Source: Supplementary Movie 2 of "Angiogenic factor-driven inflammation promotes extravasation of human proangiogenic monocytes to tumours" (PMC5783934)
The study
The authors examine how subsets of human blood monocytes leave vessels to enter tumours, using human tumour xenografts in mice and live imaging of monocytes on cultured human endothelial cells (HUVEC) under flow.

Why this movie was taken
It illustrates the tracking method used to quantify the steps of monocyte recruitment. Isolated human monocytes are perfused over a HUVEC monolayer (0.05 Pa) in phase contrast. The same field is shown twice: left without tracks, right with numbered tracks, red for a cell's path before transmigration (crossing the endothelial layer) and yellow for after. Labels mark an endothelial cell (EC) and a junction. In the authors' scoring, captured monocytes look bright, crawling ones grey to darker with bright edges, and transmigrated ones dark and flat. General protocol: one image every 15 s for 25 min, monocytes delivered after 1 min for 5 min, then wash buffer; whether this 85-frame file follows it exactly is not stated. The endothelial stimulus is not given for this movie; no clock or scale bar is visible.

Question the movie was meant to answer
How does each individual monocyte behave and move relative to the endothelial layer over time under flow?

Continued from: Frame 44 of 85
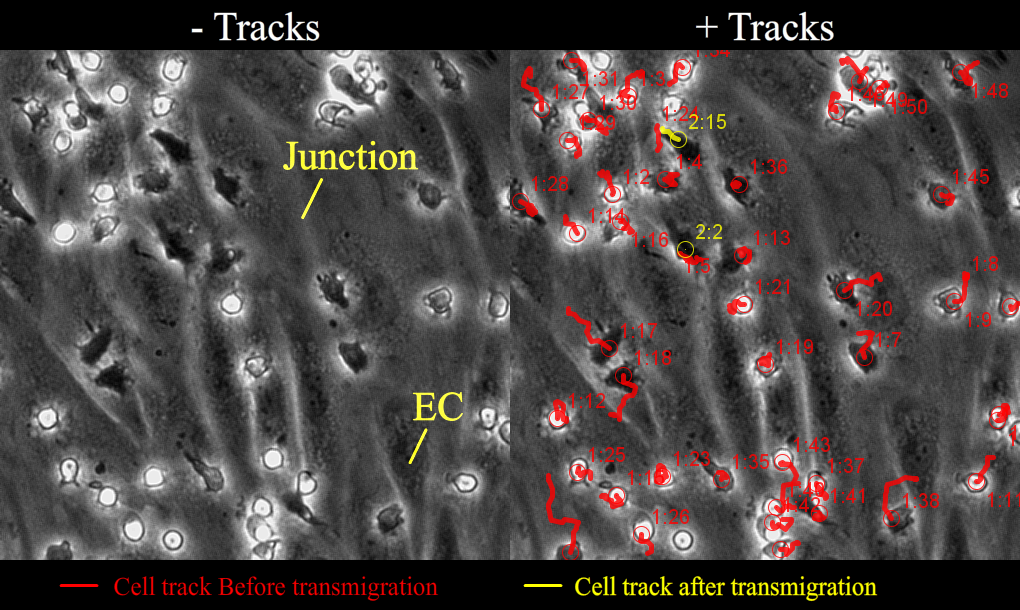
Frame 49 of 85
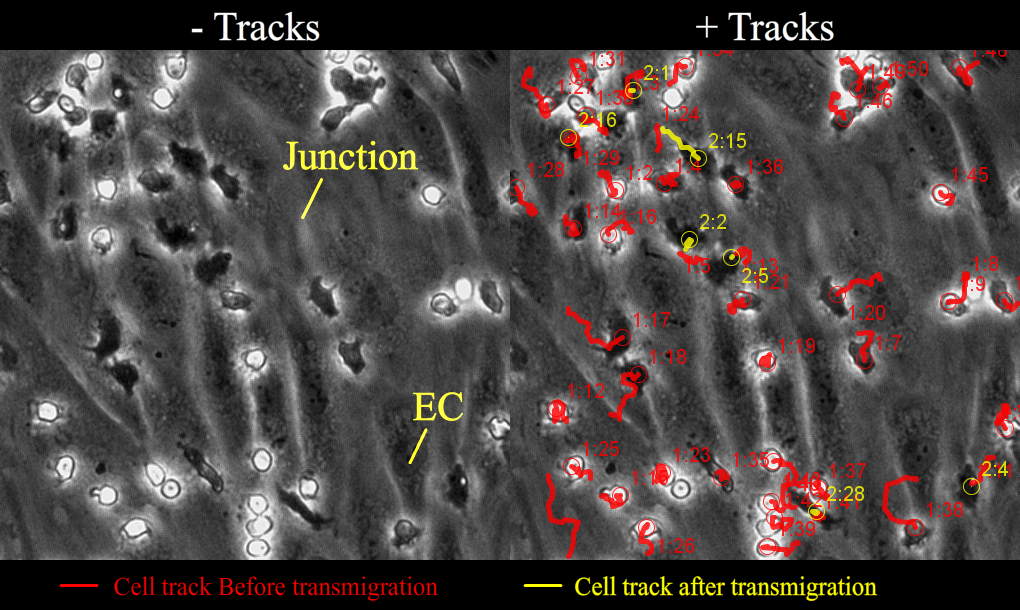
Transmigration comes in a burst: within five frames scored crossings rise from two to seven, at cells 41, 3, 13, 29 and 11 (tracks 2:28, 2:1, 2:5, 2:16 and 2:4; the post-crossing numbers form a separate series). Cell 11 shows the process best. It stays bright, its bright part shrinks to a dot while a dark, spread body appears around it, and then it is scored. The dot is probably the last of the cell body above the endothelium, drawn through a narrow opening by actomyosin contraction as the front spreads beneath. Cell 3 also keeps such a dot, and cell 14 develops one while its track is still red, so it may be mid-passage. Cell 13's earlier bright remnant now looks more like partial insertion.

Cell 11 converts in about three frames, almost in place. The monolayer shows no lasting gaps, suggesting rapid resealing; in other work, endothelial pores stay confined in size and close directly behind migrating leukocytes (PMC4737874). The route stays unresolved.

Cell 2:15 keeps creeping away from its crossing site. Cell 21 darkens, while 16 and 45 round up and brighten, so uncrossed cells can still reverse.

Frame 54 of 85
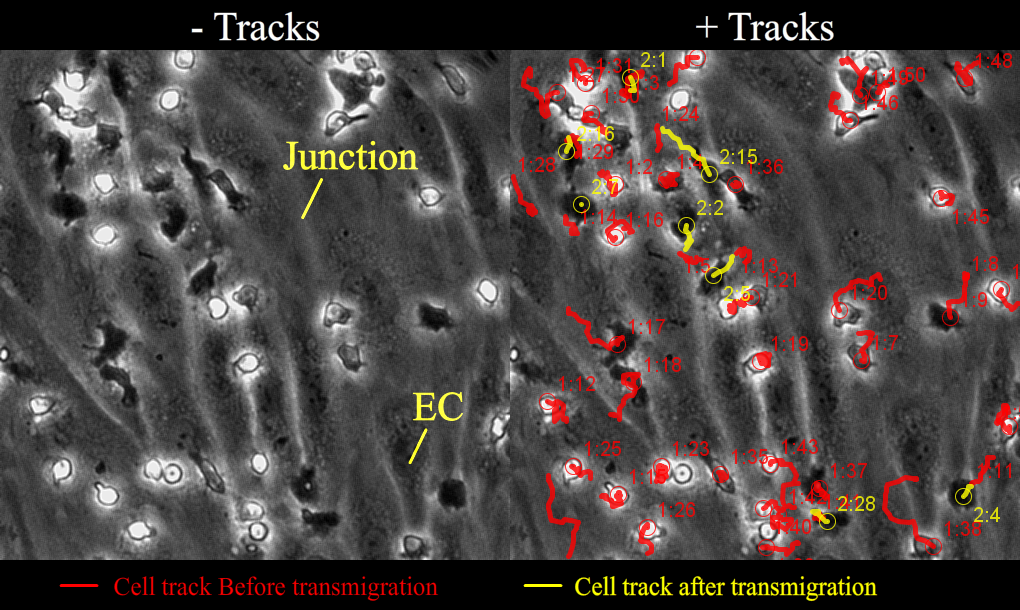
The endothelium lets one more monocyte through, cell 14, now track 2:7. Its bright dot disappears as the flat, dark body remains, supporting the earlier reading that the dot was the last of the cell body above the sheet. One new crossing after a burst of five suggests that cells pass when each is ready rather than at a steady pace.

Crossed cells now migrate. Cell 2:4 loses its dot and compacts, 2:15 draws out into a thin process, and 2:2, 2:5 and 2:28 creep short distances in different directions. An untracked round cell beside 23 inches the opposite way to 2:5, as a cell rolled slowly by flow might. This argues against passive drag of the crossed cells and fits active, actin-driven crawling sheltered beneath the endothelium.

Above it, neighbours diverge. Cell 8/9 loses its bright companion, then abruptly flattens into a dark, spiky body, still scored uncrossed, while the dark cell beside it rounds up brightly. Cell 20 also pales again, so spreading stays reversible. Cell 37's site briefly shows a bright dot on a dark body, perhaps another crossing under way. No lasting gap is visible.

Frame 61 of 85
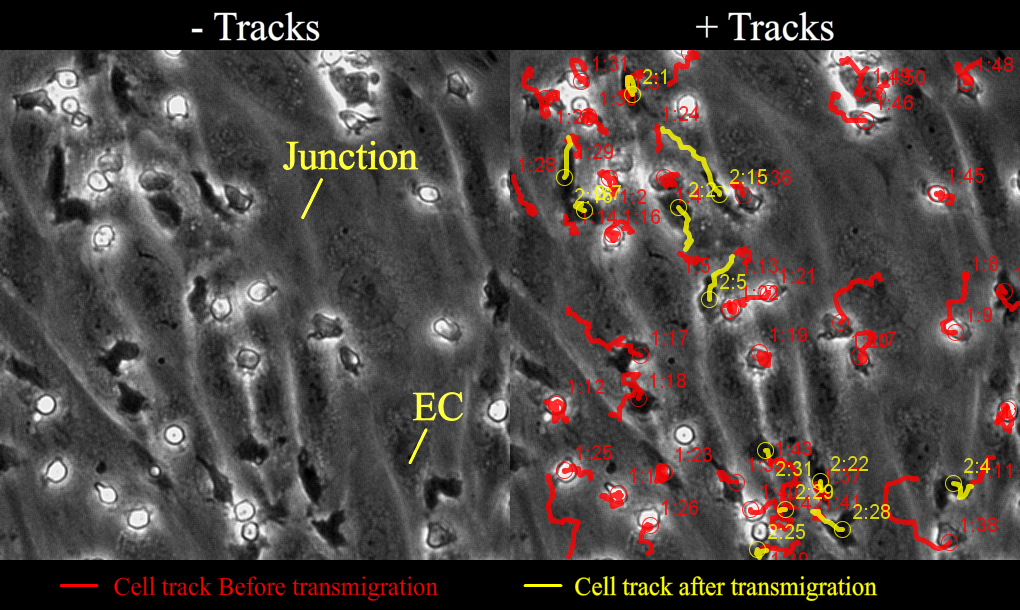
The endothelium lets through another burst of monocytes: four crossings, against one in the previous interval, all around the former 37–43 group (2:25 first, then 2:22 and 2:29, later 2:31). Track 2:22 begins at cell 37's site, supporting its bright dot as the last of the body above the sheet. Such clustering may reflect locally loosened junctions or more adhesion ligand, or simply more monocytes waiting there; no lasting gap is visible.

Crossed cells keep crawling. Cell 2:16 stretches along the endothelial long axis and travels toward 2:7, while 2:2 creeps the opposite way and 2:4 doubles back, further evidence against drag by flow.

At the right-hand border, two neighbours swap states. Dark, spiky cell 8/9 rounds up brightly, so its flattening was reversible, while the other's bright body shrinks as it turns dark, like a crossing, though still scored red. Cell 23 does much the same: its bright body fades and a dark, elongated body emerges at the same site, so it is probably inserting. The bright, round cell that had lain beside it is a different, untracked cell that drifts away, probably rolling. Cells 17 and 18 also remain red despite being dark and flat.

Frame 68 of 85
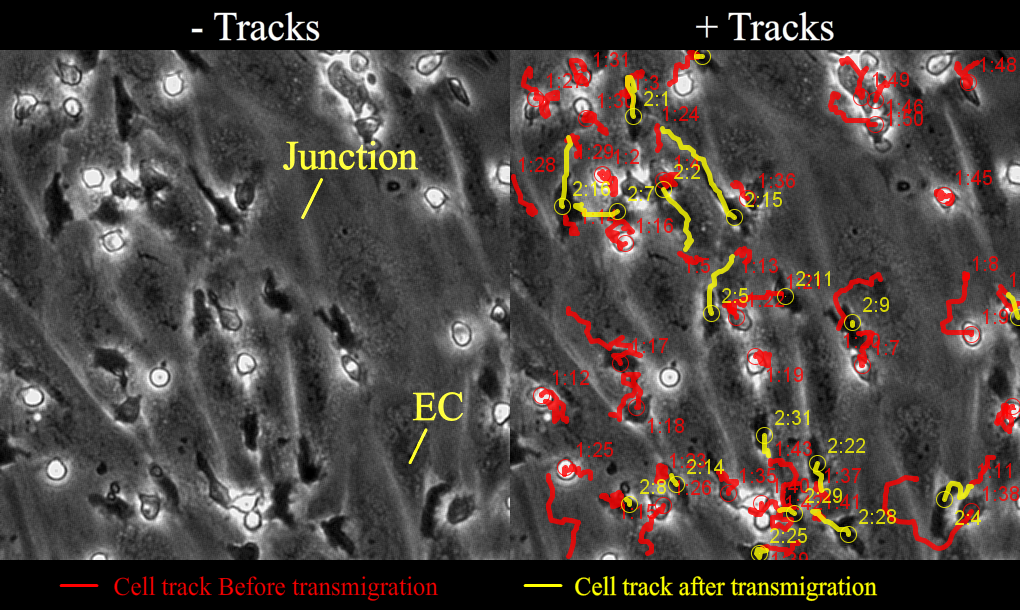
The endothelium now passes monocytes across the whole field: six more crossings are scored, including 2:14, 2:8, 2:9, 2:11 and the border cell that was shrinking beside 8/9. This spread argues against one especially permissive patch, and no lasting gap is visible.

Cell 20 is the most informative. It goes from dark and spread to bright and round, then shrinks to a bright remnant and becomes a dark, spiky body, scored 2:9. Its earlier darkening was therefore surface spreading, and it probably released that contact before inserting. Cell 21 likewise passes from bright and round to dark within about two frames, consistent with actomyosin pulling the body through behind an inserted front. Track 2:14 begins at cell 23's site, on the dark body that had emerged there, supporting partial insertion as the earlier step.

Beneath the sheet, 2:7 crawls toward cell 2, 2:15 thins, and 2:2 keeps creeping away from its crossing site toward cell 4. Above it, cell 22 extends a long process toward 2:5, perhaps probing for entry, while 18 pales, still uncrossed.

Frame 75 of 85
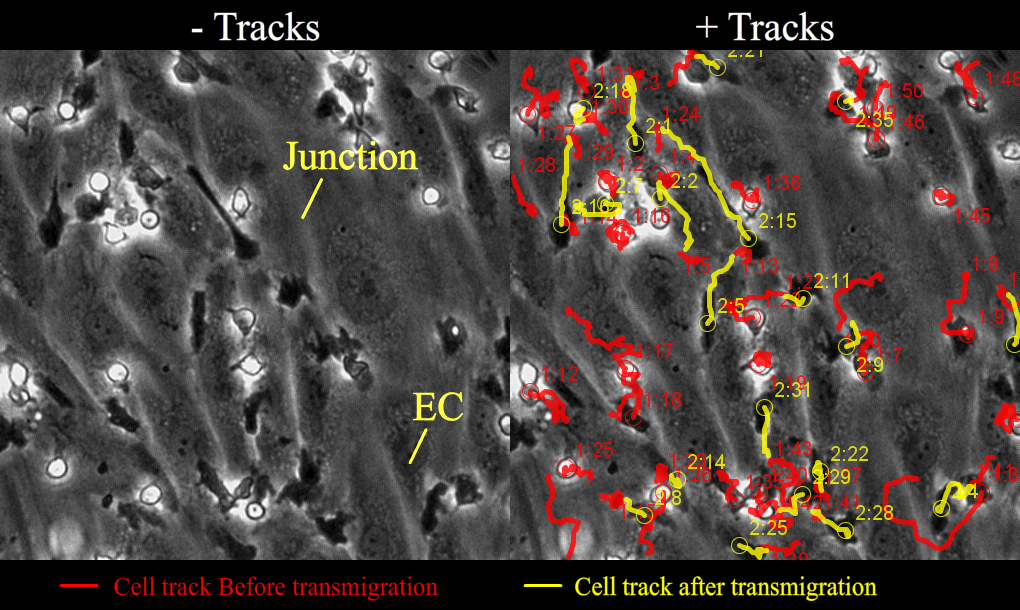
The endothelium is still passing monocytes, but more slowly: two new crossings are scored, 2:18 near cells 29 and 30 and 2:35 beside 49 and 50. Cell 9 probably is mid-passage. Its bright body shrinks steadily to a dot while a dark body spreads around it, as in cell 11, though its track is still red. It barely moves sideways, so a front is probably anchored beneath the sheet while actomyosin draws in the rest.

Above the sheet, one untracked round cell moves stepwise from beside 17 to join the group around 16, about eight cell diameters in seven frames. It is probably rolling with pauses until captured there, perhaps by other monocytes, and so probably shows which way the flow runs.

Beneath the sheet, crossed cell 2:1 crawls in the opposite direction to this roller and 2:31 in the same one, again against passive drag, and 2:2 turns back on its path. Cell 2:15 stretches into a broad front with a long tail pointing back along its path, suggesting that its rear adhesions release slowly. Cell 17 rounds up brightly while uncrossed, confirming that its dark, flat state was surface spreading. No lasting gap is visible.

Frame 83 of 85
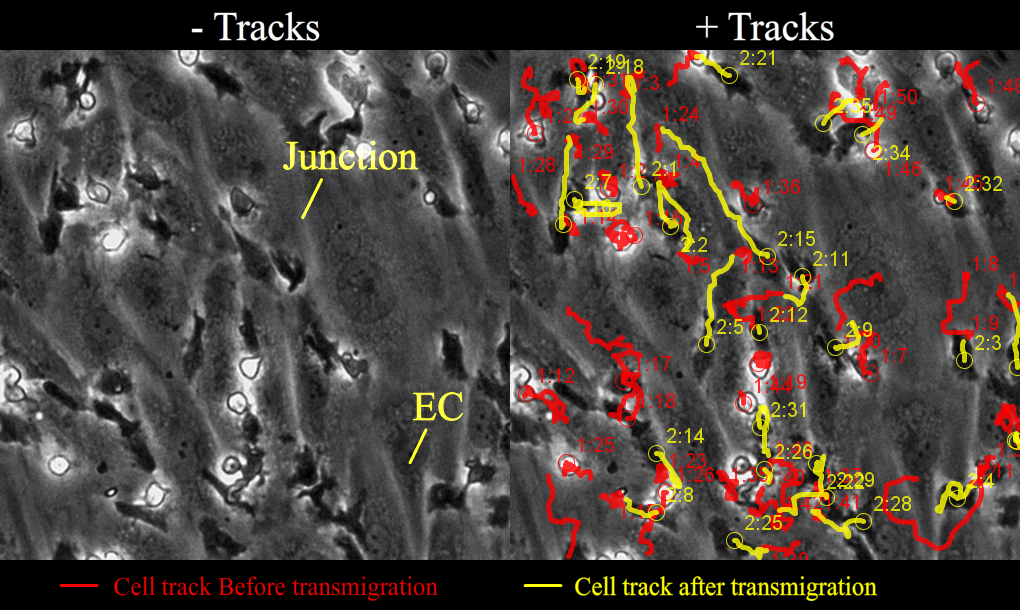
The endothelium lets through another group of monocytes: at least seven crossings become visible as scored tracks (2:34, 2:3, 2:19, 2:26, 2:12, 2:32 and one at the right-hand margin), so the previous slowdown was only a lull. Cell 9 becomes 2:3 and its bright dot disappears, confirming that it was mid-passage. Cell 2:12 repeats the sequence quickly: a bright teardrop shrinks almost in place while a dark, narrow body emerges, within about four frames, probably as actomyosin draws the rear through behind an inserted front. Cell 45 crosses near its long-held site, scored 2:32 while a bright remnant is still present.

Beneath the sheet, 2:15 shortens its long tail as its body advances to 2:11, supporting slow but eventual rear release. Cell 2:1 narrows while creeping toward the group around cell 2.

Above it, cell 17 abruptly flattens again and 36 darkens in place. Both remain red, so spreading still does not equal crossing. No lasting gap is visible, suggesting that the openings reseal, though the route remains unresolved.

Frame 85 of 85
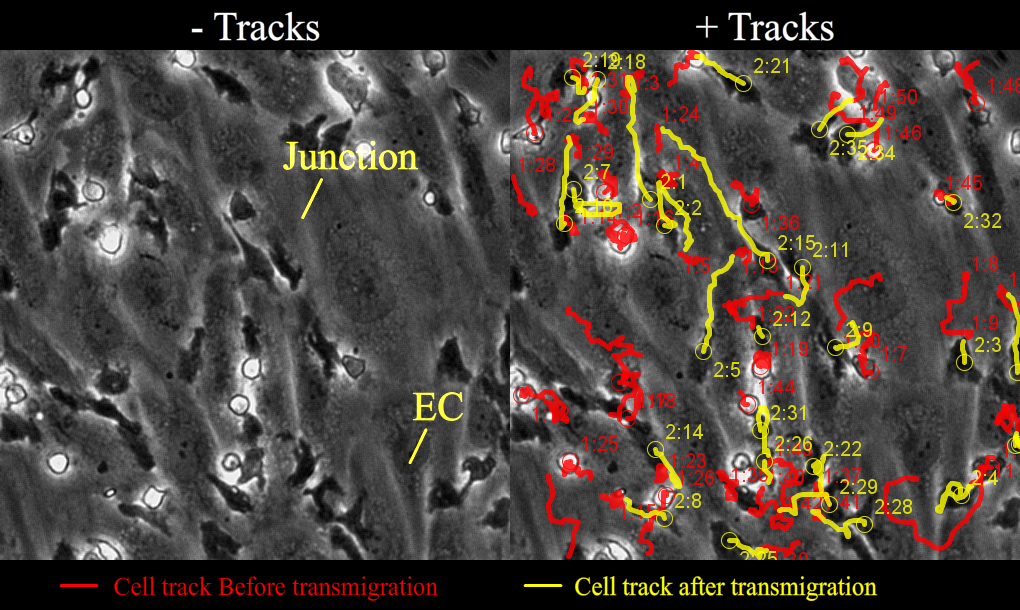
The endothelium lets no further scored monocyte through in these last two steps, too short a pause to mean that transmigration has ended. Crossed cells keep crawling: 2:21 advances along its path, 2:34 turns toward 2:35, and 2:11 continues on its course alongside 2:15, where the two dark, elongated bodies now lie side by side with a thin bright seam between them. Opposed directions again fit actin-driven crawling beneath the sheet rather than drag by flow.

Above it, cell 7 compacts from an elongated to a triangular body, while 16, 19, 25 and 44 stay bright and round, and 17 and 36 stay dark but unscored. Cell 45's bright remnant persists after its crossing was scored as 2:32, so its rear may still be above the endothelium, or a neighbour may lie there.

The movie thus ends with captured, spread and crossed monocytes side by side on a sheet without lasting gaps. Such varied timing probably reflects differences in integrin activation and local junctions, neither visible here.

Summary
Endothelium under flow captures monocytes, which spread, then either round up again or squeeze through and crawl on beneath the sheet. Passing, unattached cells are frequent for about 20 frames (14–33), matching a 5 min delivery at 15 s per frame, so the movie probably lasts about 21 min. No monocyte had been captured at frames 1 and 11. By frame 18 (about 4 min) about twenty touched the endothelium, though many contacts lasted only one frame. From frames 22 to 39, firmly held cells flattened and darkened, often almost in place, and some later rounded up. The first crossing was scored at frame 40 (about 10 min). The running total reached seven at frame 49, twelve at 61, eighteen at 68 and at least twenty-seven at 83, in uneven bursts. Crossed cells crawled in different directions, against passive drag by flow. The sheet showed no lasting gaps. From other systems, selectins, integrins and actomyosin probably drive these steps; none was labelled. The route was unresolved here, but the paper's Supplementary Movie 1, with labelled VE-cadherin, is described as showing crossing only at junctions.

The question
The movie answers this partly. It clearly shows varied individual behaviour: brief contact, arrest (frames 18–24), spreading and short crawling (24–39), crossing (40–83) and continued migration (54–85). Cell 24 stays near its capture site, crosses, then travels about eight cell diameters as 2:15, whereas cell 38 follows a path of more than ten diameters without a scored crossing along it. Cells 19 and 25 stay mainly near where they settled. The exact moment of crossing is less secure. Dark, flat cells can still lie above the sheet, without depth information, and crossing depends on the authors' scoring. Crowding also hides some identities, and one field cannot give general rates.

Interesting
First, flattening is reversible. Cells 20, 17 and 8/9 darken, then round up brightly; 20 and 8/9 cross only later. Monocytes may test sites and release them, perhaps through changing integrin activity. I am confident of the shape change, less of its cause. Confocal stacks with an integrin-activation reporter or integrin blockade would test it.

Second, several crossings leave a shrinking bright dot on a spreading dark body (cells 11, 14 and 9). This suggests the rear is pulled through a narrow opening after the front is anchored. I am fairly confident, since dots precede scoring. Membrane-labelled monocytes, VE-cadherin-labelled endothelium and myosin inhibition could show the route and force.

Third, the crossed cells that travel farthest (2:15, 2:1, 2:5, 2:16) go the opposite way to two slowly drifting round cells (frames 33–43 and 43–75), which probably roll with the flow; others go the same way. Crawling beneath the sheet, or against the flow, may be actively guided, and the long tail of 2:15 suggests slow rear release. I am confident that drag does not carry them, less that they prefer upstream, since the flow direction is inferred and 38 shows that long paths also occur above the sheet. Reversing the flow and changing the matrix would test it.

